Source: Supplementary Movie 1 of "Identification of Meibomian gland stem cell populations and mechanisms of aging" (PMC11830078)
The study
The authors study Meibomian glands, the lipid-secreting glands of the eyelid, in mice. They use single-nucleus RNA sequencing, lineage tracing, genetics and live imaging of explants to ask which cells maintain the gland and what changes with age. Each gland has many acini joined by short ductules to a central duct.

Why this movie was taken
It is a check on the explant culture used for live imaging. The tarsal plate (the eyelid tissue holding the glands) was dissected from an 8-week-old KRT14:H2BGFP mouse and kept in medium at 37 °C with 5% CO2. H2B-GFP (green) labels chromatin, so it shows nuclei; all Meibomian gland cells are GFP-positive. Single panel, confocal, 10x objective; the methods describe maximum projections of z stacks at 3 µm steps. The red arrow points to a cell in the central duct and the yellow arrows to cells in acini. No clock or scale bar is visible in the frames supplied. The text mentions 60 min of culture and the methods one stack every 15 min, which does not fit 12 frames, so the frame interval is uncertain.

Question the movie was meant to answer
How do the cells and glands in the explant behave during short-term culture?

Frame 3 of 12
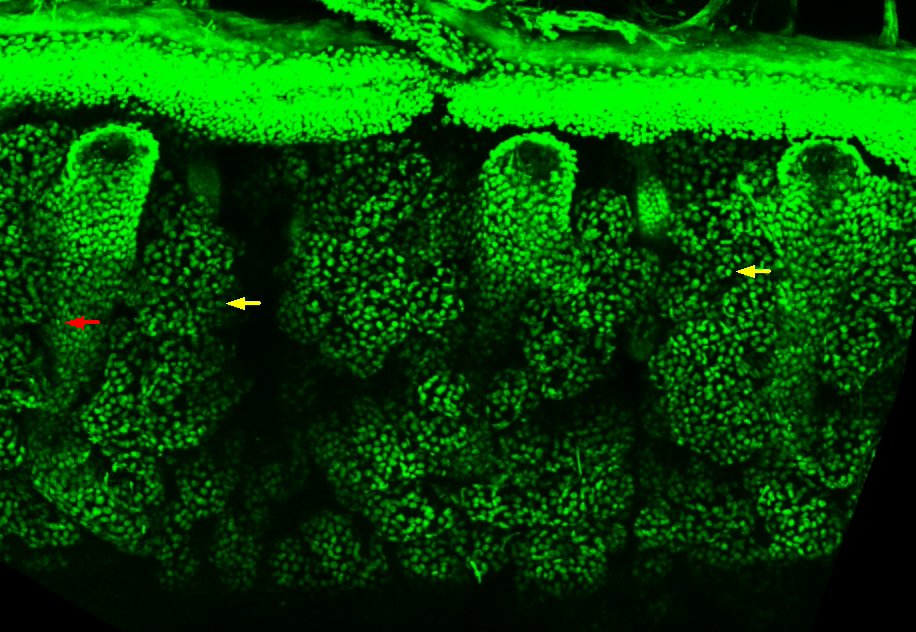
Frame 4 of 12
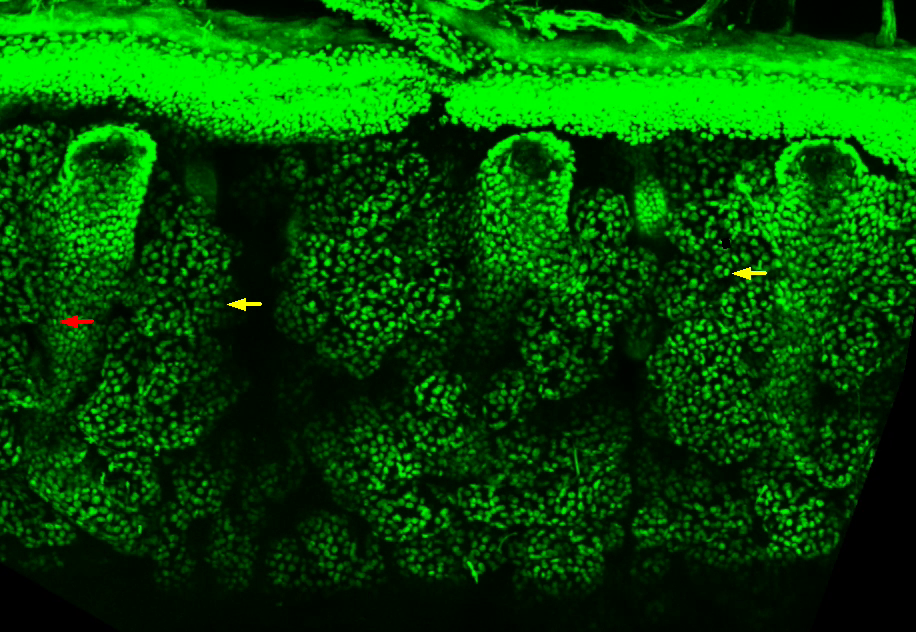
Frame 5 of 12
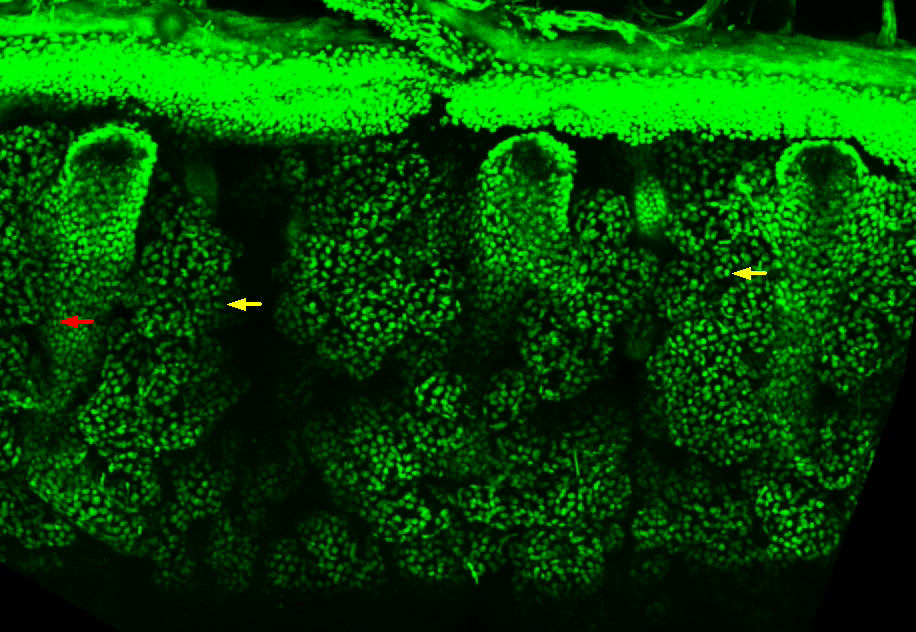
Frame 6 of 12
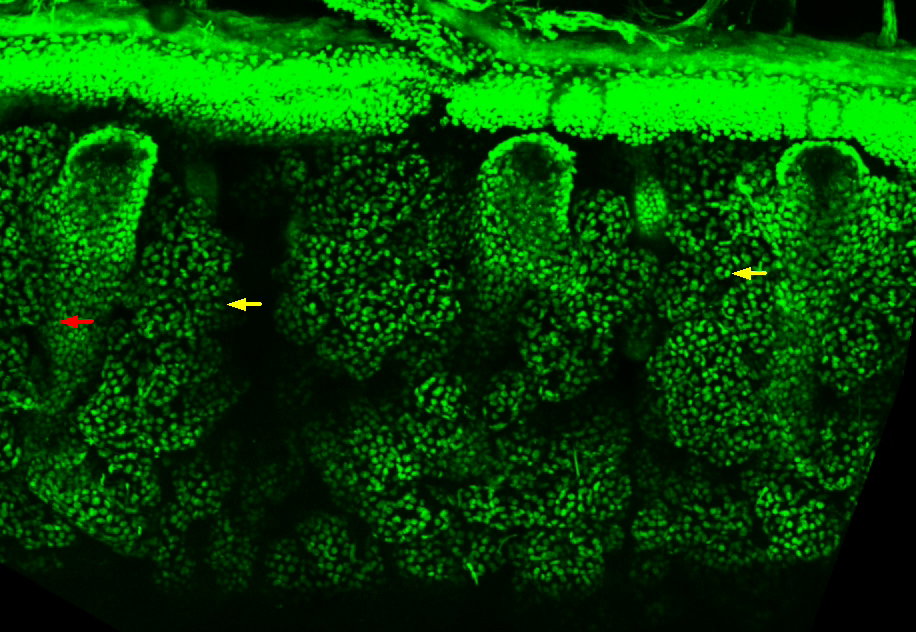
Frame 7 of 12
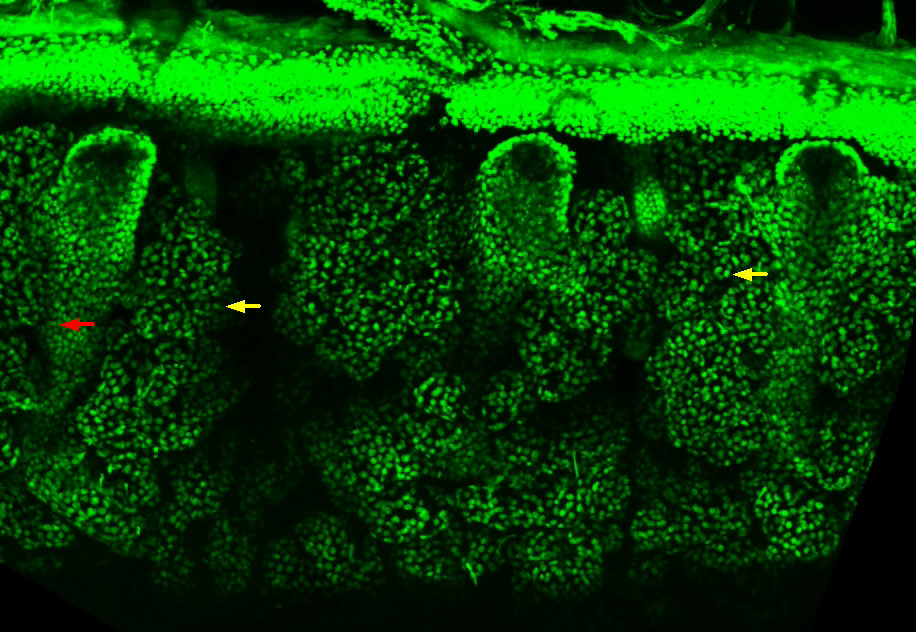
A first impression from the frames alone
Three glands start to expel droplets almost together. Seen: no droplet outline is clear in frames 1-4, then arcs or spots appear in line with all three ducts at frame 5 and become larger or darker by frame 6. Known: blinking and eyelid muscle help express meibum in life, and meibum softens with warming. Inference: near-simultaneous onset in separate glands points to a shared trigger, such as warming, recoil of the cut tarsal plate or residual muscle contraction, more than to independent secretion. Lipid is unlabelled, so meibum is inferred from position and outward movement.

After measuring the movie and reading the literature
Three eyelid glands start dripping almost together
In one cultured piece of mouse eyelid, all three visible oil glands began to release droplets within one or two frames of each other, but what set the timing is untested: similar filling rates, a shared disturbance or chance would look the same.

The cause of the timing is untested. It would need more explants, a lipid dye, logged temperature and faster imaging, none available here. What follows concerns three glands in one explant.

Meibomian glands send an oily secretion through a duct to the lid edge, helped in life by blinking. In this cut mouse eyelid, 3 of 3 visible glands produce droplet-like outlines by frame 6, and none is visible in frames 1-3. New dark area clusters near the ducts, not between them. Saturation hardly changes from frame 4 to 5, so it does not explain the onset.

The coincidence is looser than first described. At frame 5 the middle and left glands stand clear of control windows, but the right is marginal (51 pixels against at most 42) and becomes clear at frame 6. The left object is already free at frame 5, so its exit was missed. Only the right outline is directly in line with its duct end. Later, 2 of 3 glands show a second outline, the middle at frame 7 and the right at 10-12; the left is unclear. One clean break-off is seen, in the middle gland at frame 12.

A common trigger is neither shown nor excluded. Against my preferred reading, the largest tissue shift of the movie, 2.4 px and not fully rigid, falls between frames 3 and 4, just before onset. In its favour, the next step is quiet, and the smaller shifts at 8-to-9 and 10-to-11 are not followed by restarts in all three glands. Warming is weakened because explants spent 2 h at 37 C beforehand and mouse meibum melts mainly at 26-28 C. The lumens darken gradually from before the drops appear, which fits filling but also focus drift or bleaching. Random starts would agree within one frame in about 5-19% of trials; similar filling rates would do so more often, under assumed values. Three glands picked after the fact cannot decide.

The nearest paper is the source itself. It says explants secreted meibum droplets, and Supplementary Fig. S4 marks drops at all three ducts at 45 and 60 min. Figs. 1 and 2 and Fig. S3 show none. Only onset order and restarts are left as new. Movie 2 cannot test them, and my detector for it failed its control.

Verdict: real droplet-like objects, meibum by inference, loosely clustered onset, trigger undetermined, main event already reported.

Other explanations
1. Shared physical trigger (jolt, relaxation or recoil of the plate, warming, medium change): about 25%. For: step 3-to-4, just before clear onset, is the largest tissue shift in the movie (mean -2.39 px, differing by 1.55 px between patches, so not fully rigid). Against: step 4-to-5 is quiet (0.19 px, range 0.35); the shifts at 8-to-9 and 10-to-11 (-1.59 and -1.54 px) are about two thirds as large and no three-gland restart follows; duct spacing changes at most 1.7 px overall; warming is weakened by 2 h at 37 C, though temperature at the stage is unknown. I cannot reject it.
2. Chance among independent glands: about 15%. Uniform starts over frames 2-12 fall within one frame in 5.2% of trials, geometric waiting in 5-19%; three glands, chosen after the fact. If the right gland is dated to 6 and the left earlier than 5 the spread is wider.
3. Muscle contraction: about 4%. A twitch between frames would be missed; nothing supports it.
4. Artefact or non-meibum objects (bubbles, medium droplets, focus): about 6%. The left margin dims and loses focus, but that does not make a ring or break-off. Chemistry is not excluded.

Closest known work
Nearest: PMC11830078 (source, opened): same drops from the same three glands. Left as new: only the onset order, its looseness and the later restarts, from one explant.
PMC12691926 (passages opened): wild-type mouse meibum melts mainly at 26-28 C, fully liquid above 45 C; melting governs expressibility. Explains flow at 37 C; no glands watched.
PMC9737810 (passages opened): mouse Meibomian slices keep producing lipid for 21 days; no drop-by-drop orifice release in passages read.
PMC3737109 (not opened, abstract in search): incomplete blinking and tear lipid deficiency.

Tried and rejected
Dark area referenced to frames 1-3 also rose in left control windows because that margin dims; replaced by frame-to-frame measures. Saturation hiding earlier drops: not supported. My first view that no tissue movement accompanies onset was too strong: the largest shift is at 3-to-4. A frame-4 start in the right gland is only weakly supported (52 against 36 in controls). The Movie 2 detector lacked specificity and was discarded. Searches for synchrony or explant drop release gave no match.

